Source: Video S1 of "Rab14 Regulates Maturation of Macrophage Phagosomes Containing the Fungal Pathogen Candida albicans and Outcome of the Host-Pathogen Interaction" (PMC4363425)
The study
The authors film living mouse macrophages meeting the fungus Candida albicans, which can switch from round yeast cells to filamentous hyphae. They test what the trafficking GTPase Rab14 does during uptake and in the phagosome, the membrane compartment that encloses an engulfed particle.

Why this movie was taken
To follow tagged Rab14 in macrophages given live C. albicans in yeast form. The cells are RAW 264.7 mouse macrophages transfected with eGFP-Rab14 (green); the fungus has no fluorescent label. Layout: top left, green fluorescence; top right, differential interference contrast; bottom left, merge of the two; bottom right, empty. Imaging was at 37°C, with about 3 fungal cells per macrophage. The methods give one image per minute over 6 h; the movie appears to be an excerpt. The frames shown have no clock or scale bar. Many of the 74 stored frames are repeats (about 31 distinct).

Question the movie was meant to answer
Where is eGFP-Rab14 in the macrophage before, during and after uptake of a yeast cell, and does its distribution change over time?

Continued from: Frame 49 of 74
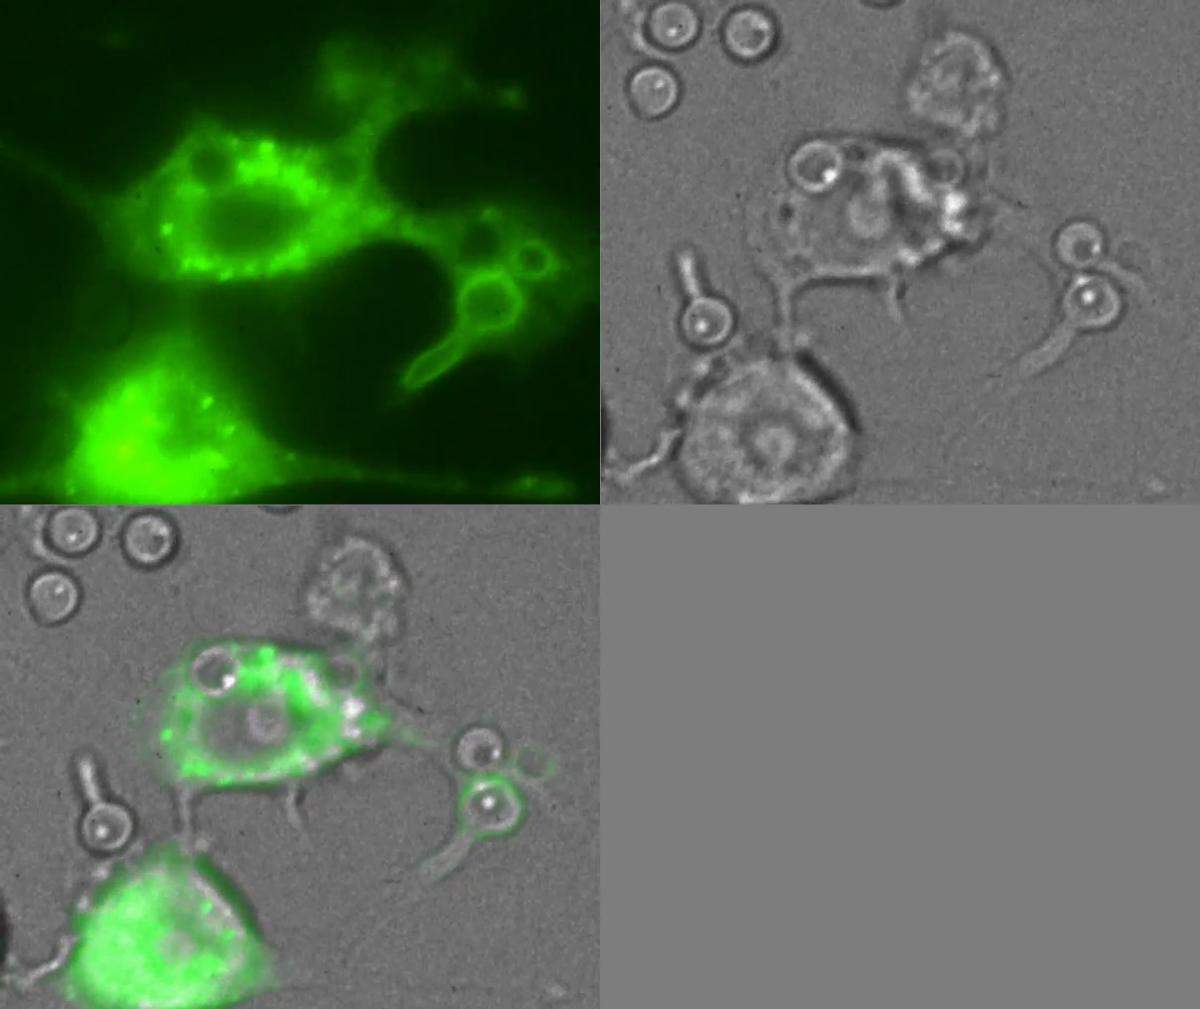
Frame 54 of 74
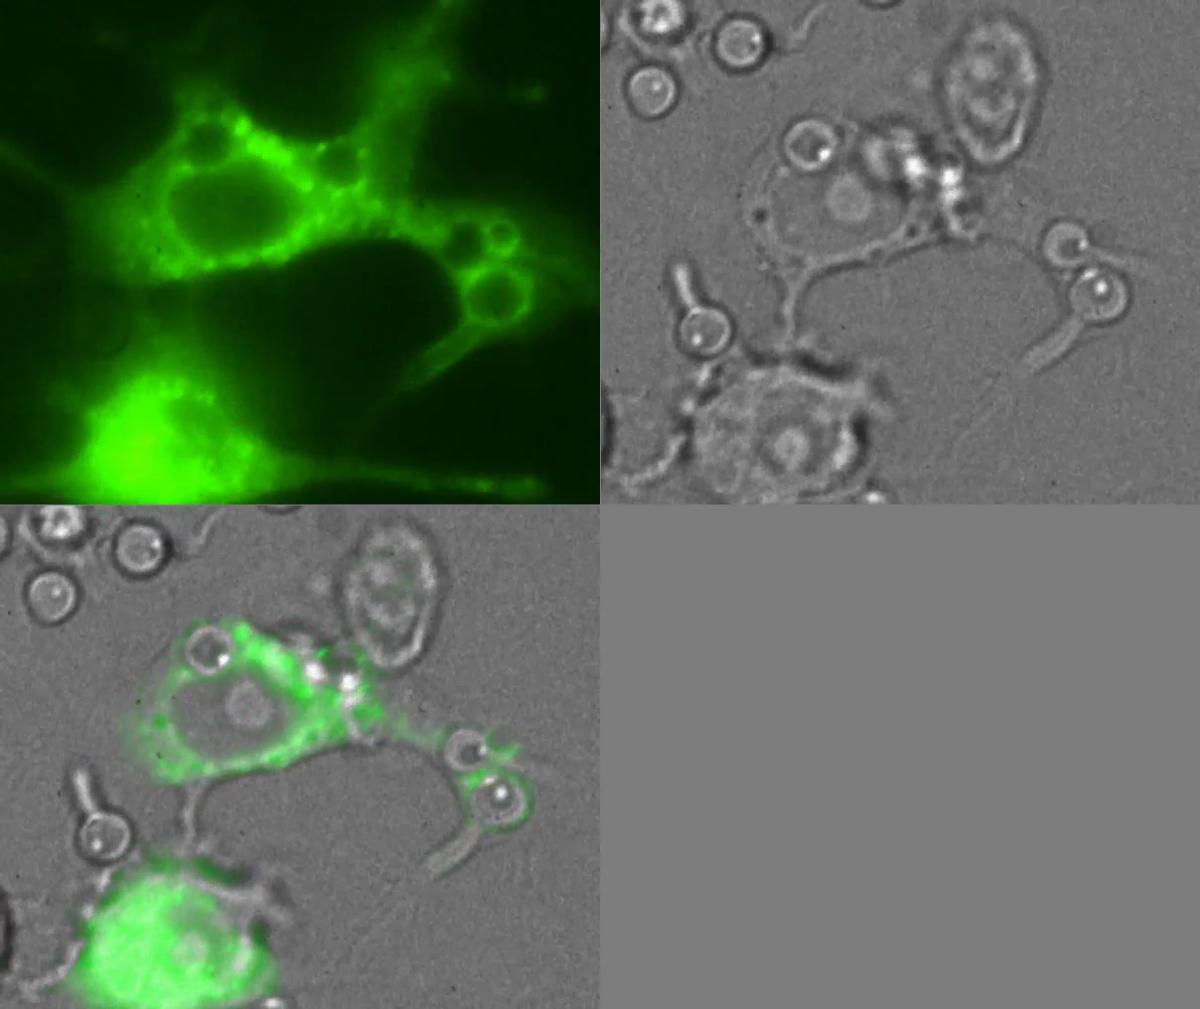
The long-lived Rab14 coat on the filamentous yeast's phagosome is now thinning unevenly. The sleeve around the germ tube stays sharply outlined at first, then fades late in the interval, while the ring around the yeast body persists but becomes dimmer and patchier. Transmitted light still shows the germ tube in place, so the fungus has not pulled back. Rab14 may be leaving the germ-tube membrane first, which would mean one phagosome can hold regions of different Rab14 content. The macrophage's nucleus and perinuclear puncta also change sharpness, however, so a focus shift could explain much of this.

The probable macropinosome shrinks slightly, keeps its Rab14 and comes to lie against the older yeast, whose phagosome stays ringless. Contact alone therefore does not visibly transfer Rab14; no fusion is evident. Beside the nucleus, Rab14 puncta now dot the rims of both yeast-containing voids, perhaps docked endosomes, without a uniform coat.

The lower macrophage extends a new ruffle away from its germ-tube-bearing yeast, which still has no Rab14 ring.

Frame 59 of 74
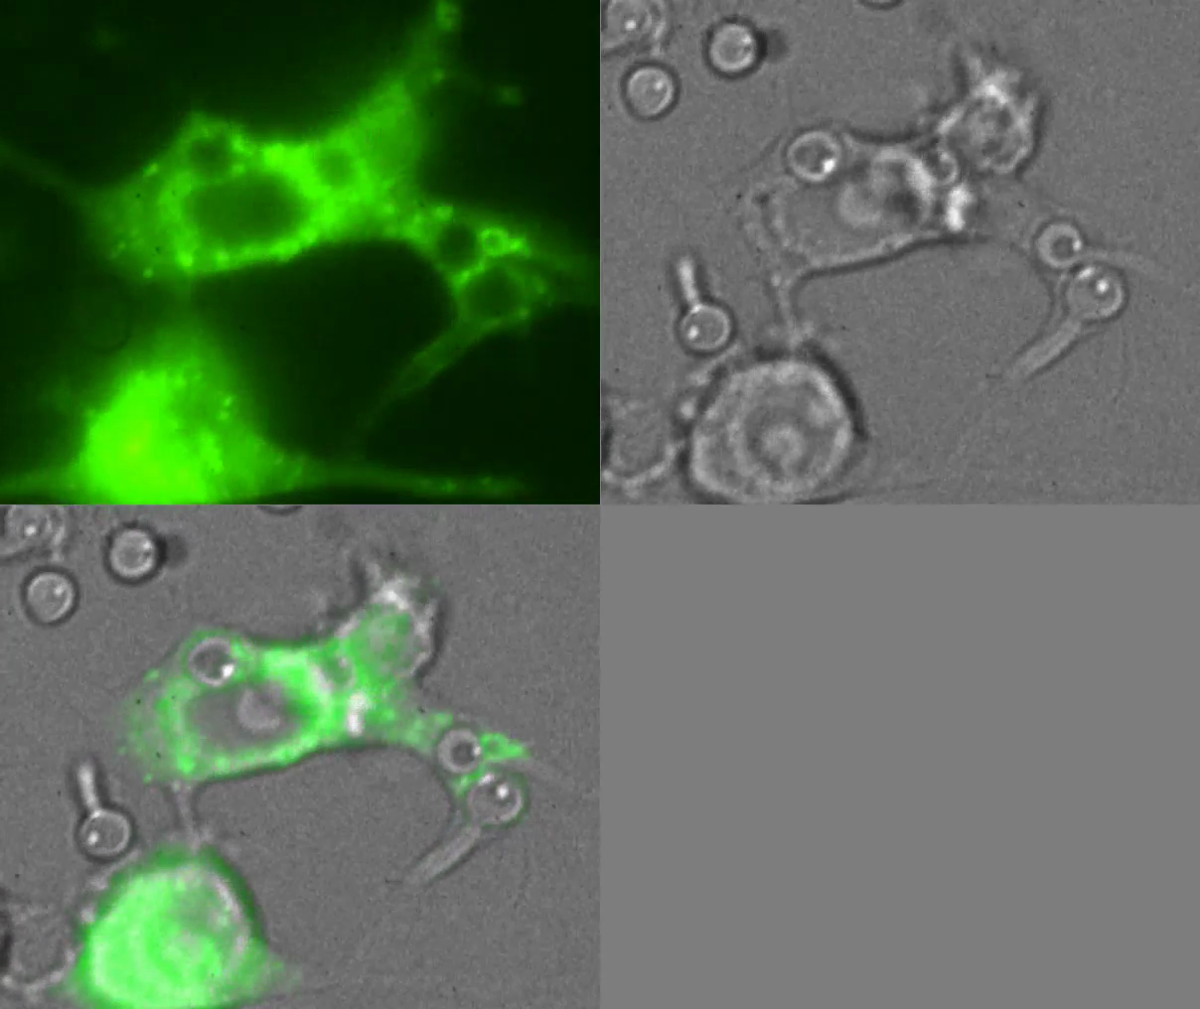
The second yeast's phagosome is now losing Rab14 from around the yeast body: its once continuous ring dims to a thin, broken outline with brighter patches where it meets neighbouring membranes. The sleeve keeps two visible edges and lengthens with the germ tube, which weakens my suggestion that Rab14 leaves the germ-tube membrane first; the earlier fade was probably a focus change. Nearby puncta stay crisp, so focus alone is unlikely to explain the body's dimming.

The older yeast remains ringless, and its probable germ tube now lies along a narrow Rab14-poor channel without a bright coat. That argues against a simple rule that Rab14 lingers wherever a filament demands new membrane.

The probable macropinosome shrinks to a small, bright, irregular ring, with Rab14 puncta beside it pointing away from the cell body. These could be fusing endosomes or recycling carriers leaving it.

The neighbouring cell that has lain over the macrophage's upper process, with little Rab14 signal of its own, contracts, ruffles and moves down toward the cell body, where Rab14 signal brightens, perhaps as the process thickens. The lower macrophage withdraws its ruffle; its adjacent yeast still has no Rab14 ring.

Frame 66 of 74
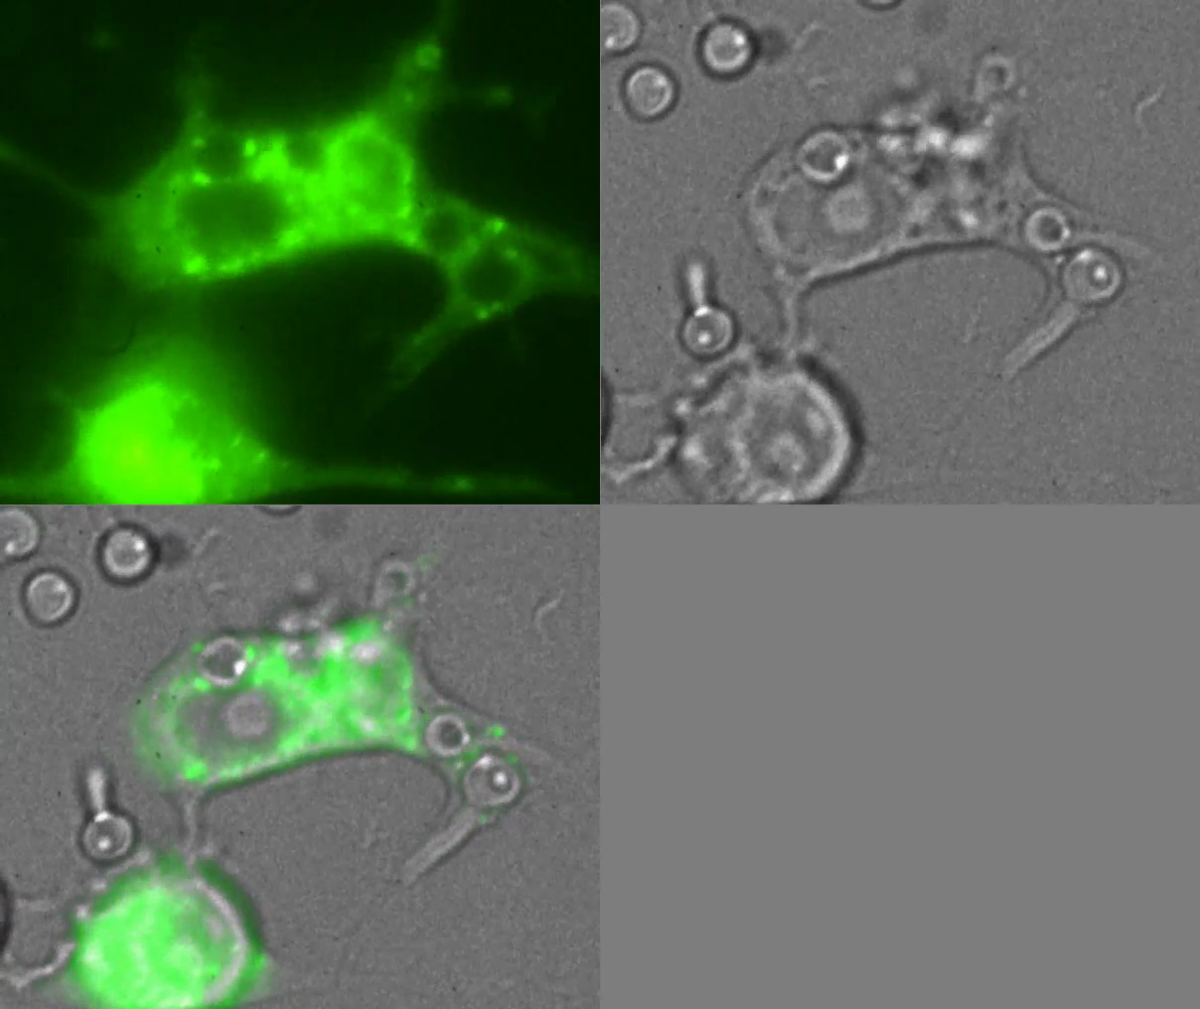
The second yeast's phagosome is completing the change its older neighbour made earlier: its Rab14 coat has broken down to a thin outline around the yeast body, studded with discrete puncta. These could be endosomes docking or recycling carriers removing Rab14. The germ-tube sleeve is now faint too, though its edges are briefly clearer midway. The germ tube inside is about a tenth longer, so filament growth does not by itself hold Rab14 on the membrane; having been filamentous at uptake may only have delayed its departure. The puncta are sharp, which makes defocus an incomplete explanation.

The probable macropinosome loses its visible lumen, compacts, then gives way to separate Rab14 puncta, consistent with fluid loss followed by fragmentation or fusion with endosomes.

Larger Rab14 puncta gather beside the perinuclear yeast without forming a ring. Vigorous ruffling spreads and then draws in where the unlabelled neighbour overlapped, and a rounded Rab14-bright domain appears beneath; whether this is thickened cytoplasm or reflects the overlapping cell is unclear.

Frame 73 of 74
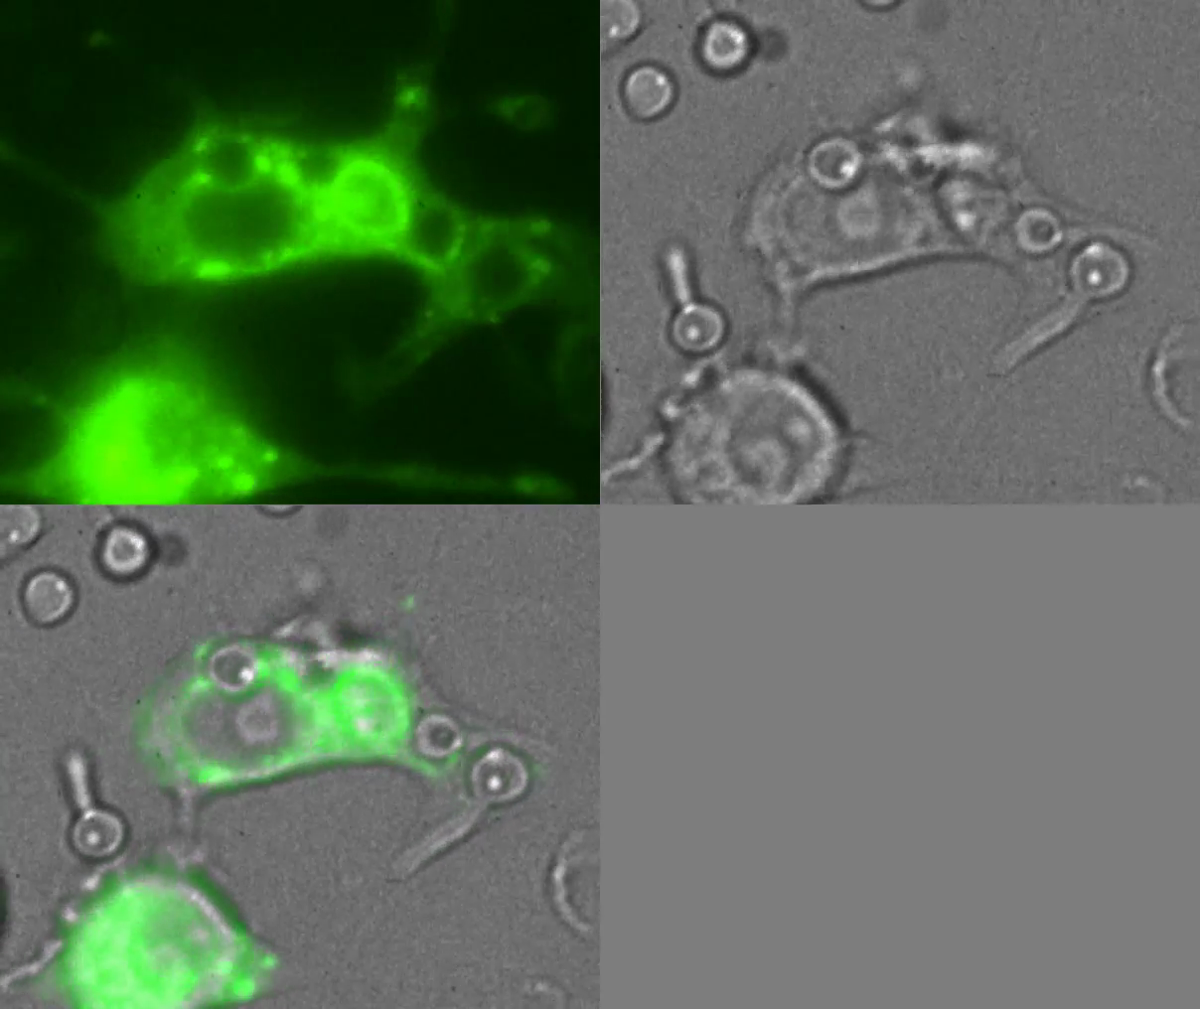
The second yeast's phagosome has now shed most of its Rab14 coat: the crisp puncta around the yeast body thin out, leaving a blurred, patchy rim, and the germ-tube sleeve fades almost into the cytosolic haze. A focus shift probably exaggerates the final dimming, but it continues a longer decline. The germ tube is still lengthening slowly, so the fungus has not collapsed and Rab14 loss does not mean it has been killed. Both phagosomes in this process therefore gained and then lost Rab14, the second, which already had a germ tube at uptake, more slowly. That fits transient recruitment, although these two cases cannot show why the timing differs.

Puncta persist around the perinuclear yeast without forming a uniform coat. The rounded Rab14-bright domain sharpens into a disc with a brighter rim, about one and a half times as wide as a yeast. It could be a large Rab14-coated vacuole or cytoplasm wrapped around the overlapping cell; transmitted light shows a curved edge there, but its contents are unclear.

The lower macrophage gathers larger Rab14 puncta near its edge, probably endosomes, while its adjacent yeast remains ringless.

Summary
Macrophages enclose *Candida* in phagosomes and remodel that membrane through exchange with endosomes. This movie shows Rab14 joining and then leaving two such phagosomes. At one distinct image per minute, the excerpt spans roughly 30 min; times below are approximate. Much of the fungus already carries germ tubes, and another of the study's movies shows smooth yeasts, so this may be the study's hyphae movie.

- First yeast: Rab14 puncta clustered around it, and a ring formed by frame 6 (2 min) and was strongest around frames 11–13 (4–5 min). It was broken by frame 18 (7 min) and gone by frame 25 (10 min). A probable germ tube then grew from it (clear from about frame 33, 13 min) without a new coat.
- Second yeast: Ruffles surrounded this germ-tube-bearing yeast around frame 18. By frame 25, Rab14 outlined its body and germ tube, and the coated sleeve lengthened with the fungus. The coat was strong until about frame 52 (21 min), then thinned and mostly disappeared by frame 73 (30 min), while the germ tube kept extending.

Vesicle fusion probably supplied membrane and some Rab14, with removal by GTP hydrolysis or recycling, but the movie shows neither directly. The lower macrophage's yeast never gained a Rab14 ring, and its uptake remains unproven.

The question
Partly answered. Before uptake, eGFP-Rab14 marks perinuclear membranes, scattered puncta and a cytosolic pool (frame 1). During apparent uptake it is faint in ruffles and around the yeast (frame 18). Afterwards it forms a distinct phagosomal coat (frames 6–16 for the first yeast, 25–52 for the second), which is later lost. The distribution therefore does change: recruitment is transient and its duration varies. In the study's movie of the Rab14 S25N mutant, enclosed yeasts show as dark voids without a bright ring, which fits a need for active Rab14.

Neighbouring phagosomes at opposite stages in frames 25 and 40, and only a small fall in whole-cell signal, argue against bleaching. Widefield blur, a focus shift near frame 54, overexpression, unseen phagosome closure and a sample of two prevent exact residence times.

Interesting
1. Rab14 stayed roughly four times longer on the phagosome of the yeast that already had a germ tube at uptake (about 20 against 5 min). A smooth yeast in another of the study's movies held its ring for about 6 images. The first yeast's later germ tube did not restore its coat, so shape at uptake may matter more than growth itself. In other work, Rab7 arrived later when *Candida* was already hyphal at uptake, but Rab5 left within 5 min whatever the shape (PMC4324242). Late closure of the sleeve is an alternative. Compare wild-type, filament-locked and yeast-locked *Candida*, measuring Rab14, Rab7, acidification and accessibility to an external dye.

2. Rab14 also coated vacuoles without visible yeast, probably macropinosomes. One lost its Rab14 rim by frame 30 yet persisted as a void carried toward the cell body; another lay against the ringless first phagosome and later gave way to puncta. Transient Rab14 may be general to large endocytic vacuoles, as Rab21 is on macropinosomes in these macrophages (PMC2726762). I am moderately sure of their identity, but fusion with phagosomes is unproven. Fluorescent dextran with fast 3D imaging would test both.

3. The neighbour overlapping the upper process moved onto the macrophage (frame 59) and was no longer distinct by frame 73, where a Rab14-rimmed disc about one and a half yeast-widths across lay inside the macrophage's outline. This could be engulfment of the cell or a fragment, simple overlap, or a vacuole. Confidence in engulfment is low. Label the two cells differently, add a death marker and image in 3D.

